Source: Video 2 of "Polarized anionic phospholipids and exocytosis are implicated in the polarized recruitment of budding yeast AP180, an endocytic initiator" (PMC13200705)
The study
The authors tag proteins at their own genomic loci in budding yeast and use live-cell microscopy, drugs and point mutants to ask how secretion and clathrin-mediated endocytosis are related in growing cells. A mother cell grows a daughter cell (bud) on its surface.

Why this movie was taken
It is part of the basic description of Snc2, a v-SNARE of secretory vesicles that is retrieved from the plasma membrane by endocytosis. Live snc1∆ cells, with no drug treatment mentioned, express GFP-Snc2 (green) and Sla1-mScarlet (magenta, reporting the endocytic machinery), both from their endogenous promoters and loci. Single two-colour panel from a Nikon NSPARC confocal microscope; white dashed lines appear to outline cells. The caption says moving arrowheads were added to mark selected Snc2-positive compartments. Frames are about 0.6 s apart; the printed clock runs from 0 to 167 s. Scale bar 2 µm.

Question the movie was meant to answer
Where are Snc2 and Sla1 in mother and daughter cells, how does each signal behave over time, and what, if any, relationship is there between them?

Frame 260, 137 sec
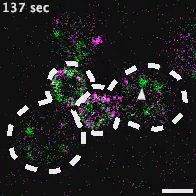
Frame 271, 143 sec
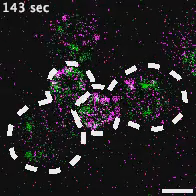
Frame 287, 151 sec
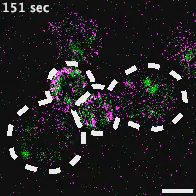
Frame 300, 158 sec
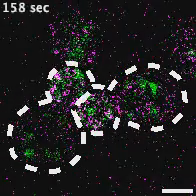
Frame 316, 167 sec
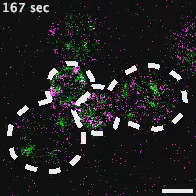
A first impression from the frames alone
Snc2 appears under a mature coat, meets it as it moves inward, and remains as a compartment after the coat is gone. Seen in the frames: a Sla1 patch present since about 129 s moves inward from about 142 s and is nearly gone by 158 s. Faint Snc2 appears just inside it from about 139 s, strengthens from about 153 s and persists after 160 s with no matching Sla1. The Snc2 strengthens while Sla1 falls, so crossover from the Sla1 channel cannot explain the late signal. Inference: either retrieved cargo builds or feeds an endosome within seconds of uptake, or a small endosome comes to meet the coat. Snc2 appearing before the coat is lost slightly favours the second. This is one example.

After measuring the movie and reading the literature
Yeast membrane compartment passes a fading endocytic patch
In one yeast mother cell, Snc2 signal lies just inside an endocytic patch, swaps sides with it as the patch moves inward and fades, and is still there afterwards; the paper already describes meetings of this kind, and 17 patches averaged from this movie show no gain of Snc2.

What speaks against the finding comes first. Across 17 mother patches free of drawn overlays, Snc2 shows no average gain at Sla1 loss: -0.6 z on either of two baselines (p = 0.93 and 0.91). Only 2 of 17 gain more than 2 z, about the 11% chance rate. Bright Snc2 is close at Sla1 loss in 4 of 17 against 10% expected (p = 0.08), and two of those four lie 7-8 px from a bud edge. The authors' arrowed mother event is detected but shows neither gain nor swap. Movie S1 has no Sla1 channel, so repetition cannot be tested there.

What is seen, once: a Sla1 patch near the right mother's neck is stationary until about 141 s, moves about 0.34 µm inward and fades by about 160 s. Snc2 lies just inside it beforehand, and Snc2 is near the site afterwards, above the 95th but below the 99th percentile for that cell. Bleed-through, about 10-13% at most, is too small to explain it.

The description needs changing. Snc2 does not build in place. It is inward of Sla1 by 5.5 px at 137-141 s and outward of it by 2.8 px at 153-156 s, with frame-sampling intervals that exclude zero. Inner signal dips as outer signal rises, and the regional peak increases only a little. A magenta display step coincides with the reported onset of movement; it affects brightness and should not move a centroid.

What is inferred: a mobile, pre-existing Snc2 compartment passed this site (about 0.6). That agrees with the first reader's slight preference for a compartment coming to the coat. Two unrelated objects (0.22) and retrieved cargo (0.15) remain. After 138 s bright Snc2 lies within 5 px of 21% of this cell's peripheral place-times, so coincidence is not excluded. Contact, fusion and function are untested; they need a Tlg2 marker, photoconversion, z-stacks and the V39A M42A Snc2 mutant. The averaged test could see about 1 z, so one vesicle's cargo could escape it, and it was aligned on Sla1 loss because only 3 of 17 patches moved more than 2 px.

The paper already reports this category from this very movie: puncta moving to and from the membrane 'as if collecting newly budded endosomes'. Fig 1, Fig 2, Fig 3 and Fig S1 were viewed. PMC10361720 reports Abp1 vesicles arriving at Tlg2 compartments. What is left is an unmarked example with a radial swap seen once, and a caution that in these 17 patches such meetings are not clearly above chance.

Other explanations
1. Two unrelated Snc2 objects, an inner one that fades and an outer one that may extend from the bright neighbour (about 0.22). For: inner green dips as outer rises; faint bridge at f303-316. Against: the green centroid shifts by only 1-2 px per step.
2. Snc2 retrieved by this patch builds or feeds the compartment (about 0.15). For: in this event local green rises from z 1.7 before to 6.5 after, and persists after Sla1. Against: green precedes the movement and ends cortical of the coat; aligned patches show no gain, -0.6 z on either baseline (p 0.93 and 0.91). The average could detect about 1.0 z, so the cargo of a single vesicle could be missed, and events were aligned on Sla1 loss, not on onset of movement: only 3 of 17 patches moved inward by more than 2 px.
3. Crosstalk, codec mixing or the display step as the source of the late green (about 0.03). Against: bleed about 10-13% at most; green is bright when magenta is nearly gone.
Chance overlap in projection is not a separate source: it applies to the main reading and to rival 1, and is not excluded.

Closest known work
PMC13200705 (source, opened): nearest. Same class of event, same movie, same proposed explanation. Left as new: only this unmarked instance, its measured radial swap (n = 1), and the negative averaged test.
PMC10361720 (opened, passages): Abp1 vesicles travel to Tlg2 sub-compartments and disappear on arrival; in arp3-D11A the Tlg2 compartment approaches the stalled site; GFP-Snc1 overlaps Tlg2. Differs in markers (Abp1/Tlg2, not Sla1/Snc2).
PMC4775215 (opened, passages): vesicles and early endosomes associate with actin cables and may interact before fusion; markers Pan1 and Hse1, not Snc2.
Toshima 2006 and Cortesio 2015, cited by the source for the same behaviour: not found by search, not opened.

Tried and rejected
Repeated frames: none. First alignment of 34 tracks: dashes and arrowheads contaminated many; redone with a 6-px overlay margin. Control aperture at (130,122) sits on a dash and the first top-mother crosstalk test locked onto overlay; both dropped. Pre-window of the first average could already contain the approaching Snc2 (it does here), so it was repeated with a baseline before the patch appeared: still no gain. Positive control: the measurement finds the authors' arrowed mother event, z 12-16, but Snc2 stays inward of Sla1 there and falls from 10.6 before the patch to 9.1 after, so it does not repeat the swap or the gain. Other close meetings: (66,73) and (76,73) in the top mother lie 7-8 px from the edge of the left bud and may be contaminated by its signal; neither shows an inner-to-outer swap, and (76,73) moves 5.1 px inward with Snc2 falling from 14.4 to 9.1. Left-mother patch (62,123): Snc2 falls from 12.6 to 6.2. The second patch with a gain, (93,39), goes 1.0 to 3.6, with Snc2 rising to 5.0 during the patch and no swap.

